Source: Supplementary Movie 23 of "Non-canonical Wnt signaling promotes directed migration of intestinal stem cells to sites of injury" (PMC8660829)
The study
The authors image living whole intestines dissected from adult female Drosophila, damage them by bacterial infection or with a laser, and test which signals affect the behaviour of intestinal stem cells (ISCs).

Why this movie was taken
It belongs to the laser-wound experiments with a drug. The intestine is treated with TAPI-1, an inhibitor of ADAM and MMP metalloproteases (methods: 20 µM, from 30 min before imaging and throughout); controls received DMSO. A wound about 30 µm wide is made in the posterior midgut with a two-photon laser. Single greyscale panel; the bright cells are most likely ISCs expressing a cytoplasmic fluorescent protein (GFP/YFP), as in the related movies. This movie's own legend was not available, so the exact label, field size (137 µm wide in related ablation movies), wound position and ablation time (just before the second frame in a related movie) are not certain. Frames about 10 min apart; printed clock (h:min:s) from 00:00:00 to 02:20:00.

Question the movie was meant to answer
How do the shape and position of ISCs near a laser wound behave over time when metalloproteases are inhibited?

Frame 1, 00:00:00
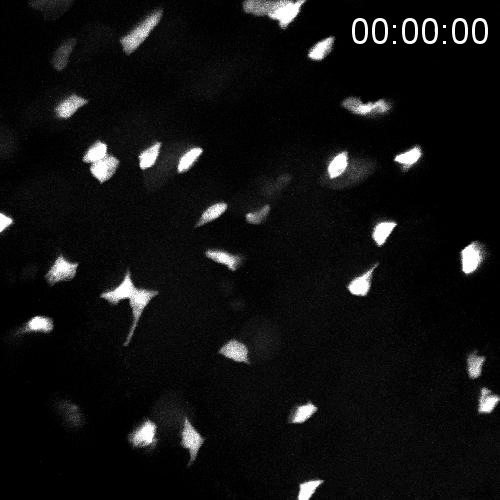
The adult fly midgut is a single-layered epithelium of large absorptive enterocytes, with small intestinal stem cells (ISCs) tucked at their base against the basement membrane and visceral muscle. ISCs divide to renew themselves and produce enteroblasts, which mature into enterocytes, or enteroendocrine cells. Here the labelled cells, most likely ISCs, are scattered singly or in close pairs, and the dark expanses between them are presumably filled by unlabelled enterocytes. The much dimmer, broader cells could be differentiating progeny retaining some reporter, or cells lying out of focus.

Most bright cells are compact, rounded to wedge-shaped, as expected of progenitors squeezed between larger neighbours. A few are already protrusive: one touching pair, perhaps recently divided sisters, has pointed corners and a long, thin process, and another cell bears a single short tail. Some protrusive activity therefore exists at the start, and later extensions must be judged against it.

No wound can be recognised, since damage to unlabelled enterocytes would be dark on dark, and ablation may not yet have happened. The test is whether ISCs extend and move toward damage when TAPI-1 blocks metalloproteases, which can shed membrane-bound signals and remodel matrix. A single frame cannot show motility.

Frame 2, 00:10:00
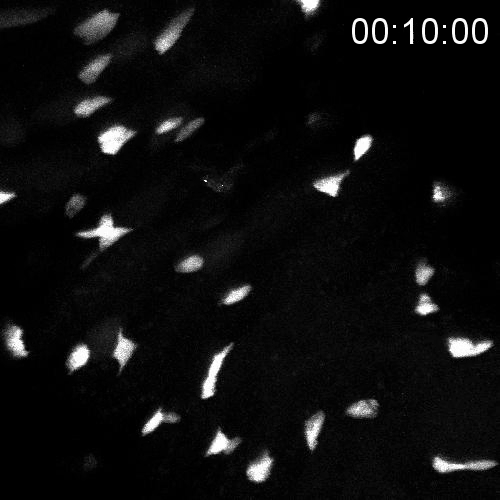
The epithelium contracts as a sheet over these ten minutes, rather than individual ISCs migrating. Taking the field as 137 µm wide, as in related movies, cells in the lower half are carried up 18 to 32 µm while those above move far less, and tissue length falls by about 40% along one axis. Compact ISCs slim along with it, and the two touching cells at upper left are pressed into one lobed mass. Contraction of the visceral muscle, perhaps triggered by injury, could do this; tissue recoil, early wound closure or tilting of the curved wall could add to it. Elongated cells low in the field have mostly just entered view.

Ablation has probably happened. Three bright ISCs in the upper centre are gone, and a faint patch with bright specks lies within a few micrometres of where the sheet's movement should have carried them, plausibly the debris of killed cells. They may instead have left focus, so the wound site is provisional.

The star-shaped pair keeps its long process, now fainter and pointing away from that patch. No wound-directed extension is evident, but ten minutes is too early to credit TAPI-1.

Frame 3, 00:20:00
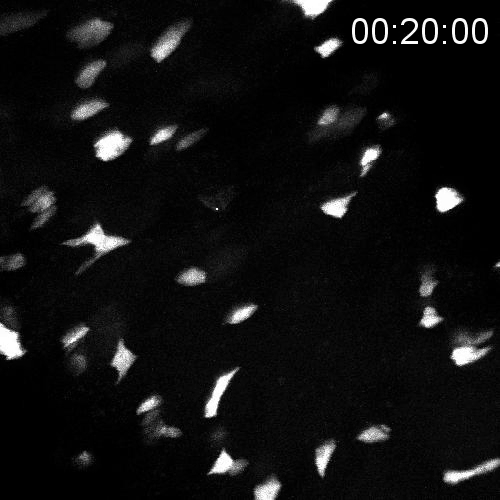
The epithelium relaxes only slightly and stays mostly contracted. Cells low in the field slide back about 5 to 6 µm and those at upper left only 1 to 3 µm, small against the 20 to 35 µm that lower cells moved in the first interval. The nearest compact ISCs above and below the provisional wound are still about 37 µm apart, compared with 54 µm before. This fits a sustained shortening of the gut wall, by visceral muscle or by tissue drawn toward the injury, better than a brief contraction that has released; a lasting tilt of the curved wall could contribute.

The ISCs ride this movement. The star-shaped pair has slightly wider arms, and its long process is brighter, but the process still points away from the provisional wound; stretching or refocusing could explain the difference. The elongated, diamond-shaped and compact cells near it largely keep their shapes, with no consistent turn toward the patch.

The patch remains faint, with fewer bright specks, and no bright cells have reappeared there although others have returned to view, modestly favouring real cell loss. Several newly paired outlines at lower left are not convincing divisions, because movement between focal planes could double or separate cells.

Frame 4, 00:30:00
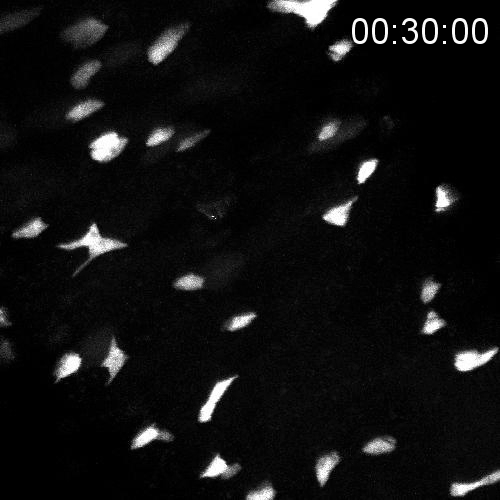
The epithelium is settling: neighbouring ISCs share a small residual shift, greater low down and on the right than at upper left, so the tissue is still carrying them rather than the cells crawling. This slower movement fits muscle relaxation after the earlier contraction, though passive drift remains possible.

Several doubled outlines at lower left and on the right now appear as single, compact cells. That strengthens the view that they were one cell captured twice while the gut moved, not divisions. The bright cell at the left edge has mostly gone, probably carried out of view or focus.

The star-shaped pair keeps its arms, and its long process, now slimmer, still points away from the provisional wound. The diamond-shaped cell keeps its points, while compact cells nearest the patch show no new extension toward it. The patch itself stays faint and speckled, without bright cells returning. ISCs therefore show no clear directed response yet, but without the DMSO control this cannot be attributed to TAPI-1.

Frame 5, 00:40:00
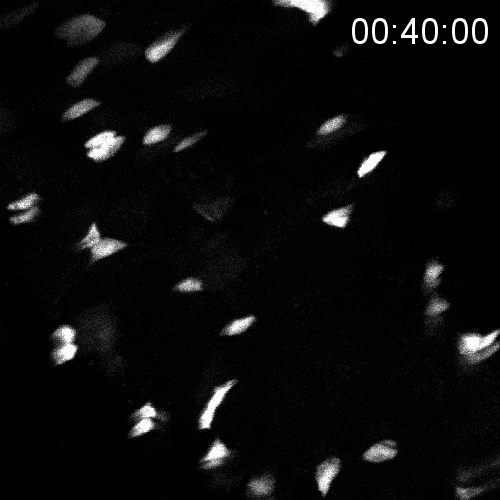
The gut wall moves again, mostly along its flanks, while the ISCs near the provisional wound stay nearly in place. Several single cells at far left, lower left and on the right now appear as stacked pairs with similar vertical offsets. Simultaneous divisions are very unlikely; a renewed visceral muscle contraction or a slip of the gut during image capture would explain them all, and the earlier pairs at lower left resolved the same way.

The star-shaped pair seems to lose its long process and most of its left arm. The ISCs could have retracted these, but the diamond-shaped cell fades to a blur and two cells on the right nearly vanish at the same time, so loss of focus is the likelier cause.

The patch remains a dim wedge, now without its bright speck, possibly because debris cleared or shifted out of focus. The compact ISCs below it and the elongated cell farther down keep their shapes, with no extension toward it.

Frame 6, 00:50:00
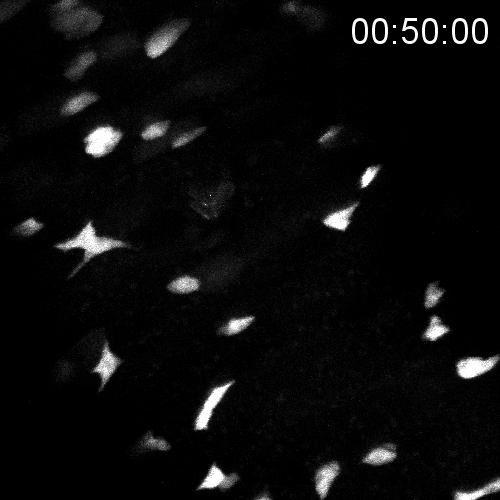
The gut wall shifts back, returning flank ISCs to an earlier arrangement rather than sending them toward damage. Cells along the lower left and right flanks slide downward together by about 5 to 6 µm while those near the provisional wound barely move, as expected if visceral muscle contracts and releases, though passive slippage could do the same.

The star-shaped pair again shows its left arm and its long process, in the same direction as before, and the diamond-shaped cell reappears sharp from a blur. Both therefore most likely left focus at 40 minutes; retraction and identical regrowth are much less likely. Its right arm, on the wound side, now carries a faint, thin tip reaching one to two micrometres farther than at 30 minutes. This could be the start of a new protrusion or a process just entering focus, so it must persist to count. The stacked cells at far left and lower right are single again, which argues against division there.

Bright specks are back in the dim patch, so the debris had probably shifted out of focus rather than cleared. No labelled cell has entered it, and the compact ISCs below extend nothing toward it. At 50 minutes there is no directed migration, and TAPI-1's contribution still needs the DMSO comparison.

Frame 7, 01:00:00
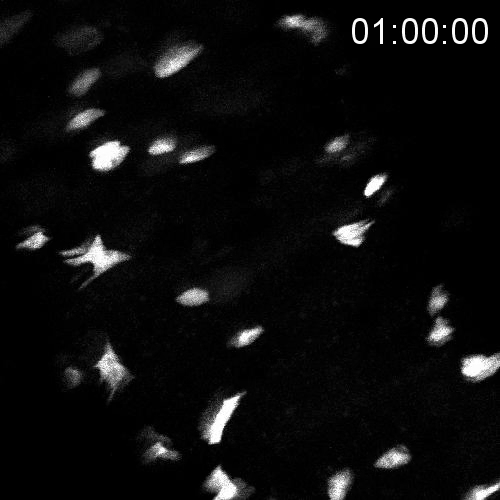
The gut wall shifts again and carries the ISCs with it, this time with cells at upper left moving farthest and those on the right flank and along the bottom moving less. Upper and lower cells therefore end up slightly closer together, which fits another visceral muscle contraction, though slippage remains possible.

The star-shaped pair seems to gain a second left arm, but this runs parallel to the first and its long process is doubled too. The far-left cell, the diamond-shaped cell and the long, rod-like cell show faint second outlines at the same time, so the tissue probably moved during capture; new protrusions or divisions are unlikely.

The provisional wound's dim patch and specks are no longer discernible. Debris could have cleared, but it has left focus before. Compact ISCs bordering the site keep their shapes and relative positions, and none has entered it. An hour in, directed migration is still not evident.

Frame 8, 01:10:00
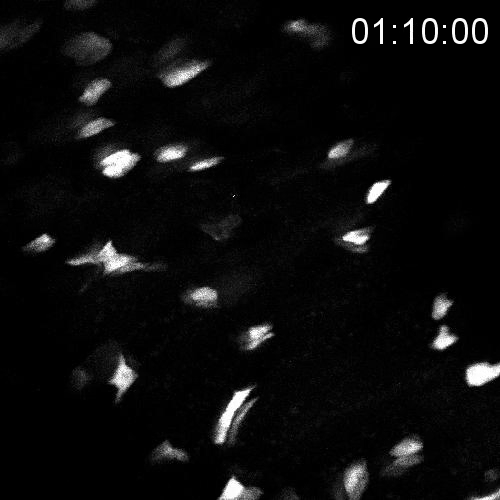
The gut wall shifts once more, carrying upper-left ISCs down and rightward while those on the right move less, so tissue movement still dominates. The star-shaped pair offers its strongest candidate yet for a new protrusion: its right arm continues into a dim, tapering tip about 6 µm beyond its end ten minutes ago. A much shorter, fainter tip showed there at 00:50 but not at 01:00, when the tissue moved during capture. The extra left arm is gone, supporting a capture artefact, and the old long process has nearly faded. ISCs could be extending on one side and retracting on the other, but a tilt in focus could exchange which processes are visible, so the tip must persist to count.

The dim, angular patch is back in the upper middle with its former brightness, so the provisional wound debris had left focus rather than cleared. The new tip extends generally toward that side, not directly at the patch, and brings the pair's edge to about 19 µm from its centre, from about 26 µm at 00:50, while the cell body has not clearly advanced. Compact ISCs nearby extend nothing clear toward it. The forked compact cell, doubled rod and stacked lower-right cell probably reflect tissue movement, not divisions.

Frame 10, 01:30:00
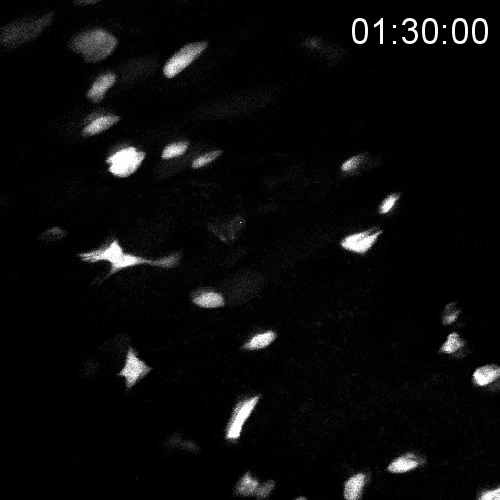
The star-shaped ISC pair probably holds and lengthens its new process. The right arm noted at 01:10 persists through 01:30, reaching slightly farther from the cell body and ending in a broader, brighter, club-like tip. Cytoplasm flowing into an actin-driven protrusion could produce this, though a focus shift could reveal more of an existing arm, and several cells at the left and lower margins dim meanwhile. The tip ends a little nearer the dim patch, but the cell body stays about as far away as before, so the pair is extending without migrating.

The old lower-left process sharpened at 01:20 before blurring again, so its fading at 01:10 was not retraction. Cells drift modestly apart as the tissue spreads. The forked cell, rod and lower-right pair are single again, arguing against divisions. Compact ISCs around the patch remain unextended, so protrusion under TAPI-1 looks confined to cells already protrusive at the start; whether that is fewer than in DMSO is unknown.

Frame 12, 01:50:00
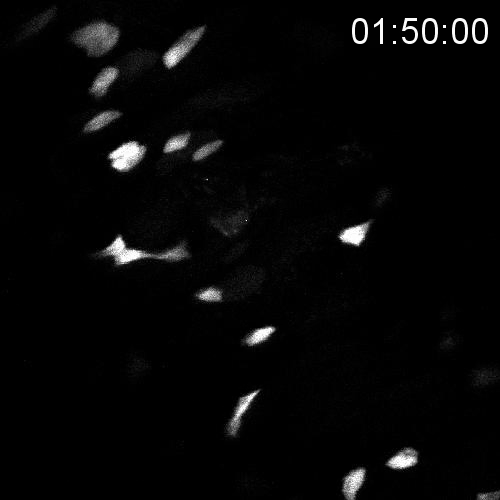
The star-shaped ISC pair keeps its right arm, which at 01:50 ends in a broader, flared tip about a micrometre farther from the body. An actin-rich leading end could spread like this. At 01:40 the neck joining tip to body nearly disappeared before becoming continuous again. Two compact ISCs beyond the patch dimmed in that same frame, so a focus shift probably hid the thin neck, and the tip need not be a separate cell. A dimmer neighbour at another depth remains possible. Such a thin neck with a club-like end also forms on several ISCs in a wounded gut without the drug (companion Movie 6), which supports reading it as a protrusion.

The pair's left arm and old process fade at 01:50, just as the diamond-shaped cell and several cells on the right flank almost vanish. The curved gut wall has probably tilted out of focus, so retraction or cell death need not be invoked. The cleft in the bright rounded body at upper left is not a division: it was two touching cells at the start, pressed together in the first ten minutes.

Compact ISCs beside the faint patch extend nothing toward it, and none has entered. Nearly two hours in, there is still no clear directed migration.

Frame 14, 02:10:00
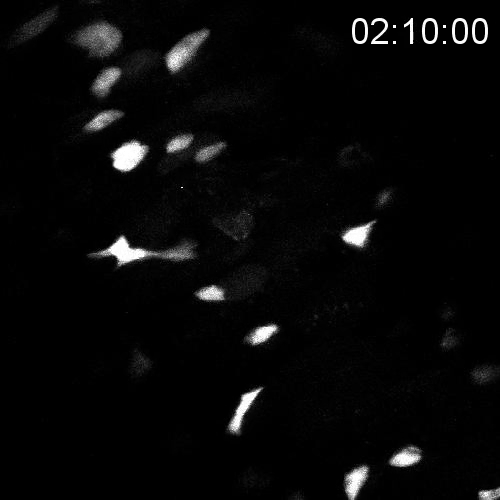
The gut is in a quiet phase: neighbouring ISCs share only a slight shift and keep their spacing, so neither strong tissue contraction nor cell migration is evident. The star-shaped pair holds its right arm, with an unbroken neck and a broad, faintly splayed tip. That favours a real, persistent extension over a separate cell, though the dim tip could still belong to one. Allowing for the shared shift, it gained only about a micrometre, so the arm is being maintained more than lengthened.

The left arm sharpened again, and the old lower-left process reappeared faintly at 02:00 before fading. Because the diamond-shaped and right-flank cells brightened and dimmed together, focus explains these changes better than regrowth. The cleft between the two pressed-together cells at upper left has largely filled in, as their overlap or focus changes.

Compact ISCs beside the patch remain unextended. The pinpoint specks change position between frames and may be detector noise, which weakens their earlier use as debris evidence. The patch itself keeps its angular outline and brightness among the same neighbours, so it remains the better marker of the probable wound.

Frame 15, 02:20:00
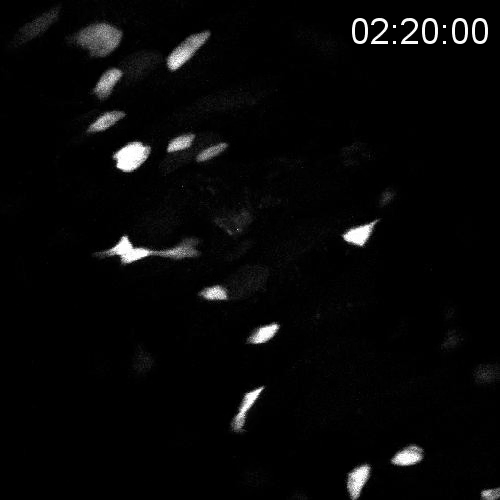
The ISCs end the movie holding their places. The epithelium carries neighbouring cells about a micrometre or less together, with little change in spacing, so the quiet phase continues without visible migration.

The star-shaped pair keeps its right arm, with a continuous neck and a tip now more clearly split into two dim lobes. Allowing for the shared shift, the tip has not measurably advanced. The arm is probably being maintained while its end remodels, although a dimmer touching cell could still form the tip. A sharper notch between the two bright bodies fits two adjoining cells, already paired at the start, rather than a new division. The rod-like cell's narrowed middle and dimmer lower half could be bending or a slight tilt.

The compact ISCs around the provisional wound stay unextended, and none has entered it. Over 140 minutes under TAPI-1, one pair has put out a lasting arm whose tip now lies about 13 µm from the patch centre, half its distance at 00:30, while its body remains about 30 µm away. Protrusion is therefore not abolished, but migration is not seen. That is compatible with metalloproteases being needed for full wound-induced motility, but only the DMSO comparison can test it.

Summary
The fly midgut is a single layer of large enterocytes maintained by small basal stem cells (ISCs), presumably the bright cells here, which visceral muscle can displace together. At 00:00 most were compact, while a touching pair and a few others carried processes. By 00:10 three bright cells in the upper centre had vanished and a faint patch lay where they should have been, probably the wound. In the same interval the tissue shortened by about 40% along one axis, carrying neighbouring ISCs together. It recovered only a little, to about 30% shorter, and shifted back and forth until about 01:30. Outlines that doubled at 00:40 and 01:00 later became single, so they do not support division. The star-shaped pair's right arm showed a faint extra tip at 00:50, lengthened clearly from 01:10, was club-ended by 01:30 and persisted to 02:20, when the tip was split. After 02:00 the tissue was quiet. Compact ISCs beside the patch stayed unextended, and no bright cell body entered it. Many flank cells dimmed, most likely through loss of focus, since central cells stayed bright.

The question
Partly. With TAPI-1, compact ISCs near the provisional wound kept their shapes and places among neighbours once the first contraction was over (compare 00:30, 01:30 and 02:20). The star-shaped pair is the exception: its right arm reaches about 10 µm at 00:30 and 20 µm at 02:20 (taking the field as 137 µm wide), pointing within about 20 degrees of the patch. Its tip closed from about 26 to 13 µm from the patch centre, while its body came only a few micrometres closer, within what tissue deformation could produce. So one pair probably extended, without clear migration. In a wounded gut without the drug (Movie 6), at least four ISCs formed similar necked protrusions. That contrast is compatible with metalloproteases supporting ISC motility, but it compares single guts, Movie 6 is not the matched DMSO control, the wound position here is inferred, and focus varies.

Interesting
1. The right arm became obvious about an hour after probable wounding, and its tip widened and split. It could be a slow, actin-rich, wound-sensing protrusion that survives metalloprotease inhibition; protrusions of the same form in Movie 6 support this. Confidence is moderate, because a dim touching cell could still form the tip. Membrane and F-actin reporters in full z-stacks, with sparse labelling of single cells, would decide.

2. Two touching cells at upper left at 00:00 were pressed into one lobed body by 00:10, as the tissue contracted. A cleft between them shows again at 00:40, 01:10 and 01:50, so they probably remained two cells, packed or stacked in depth, rather than fusing or dividing. Confidence is high for the changed outline, moderate for its cause. Nuclear and membrane markers in three dimensions would distinguish these.

3. The first tissue contraction was large and mostly lasting, bringing ISCs on either side of the patch from about 54 to 37 µm apart without crawling. Unwounded Movie 5 shows almost no such deformation at this step, and wounded Movie 6 a smaller one that reversed by the next frame. Injury could trigger visceral muscle contraction; explanted guts keep peristaltic movement unless it is suppressed [PMC9578704]. A tilt of the curved wall could mimic part of it. Confidence is high for the shortened spacing, low for muscle as its source. Muscle calcium imaging, full z-stacks and muscle relaxation would test this.

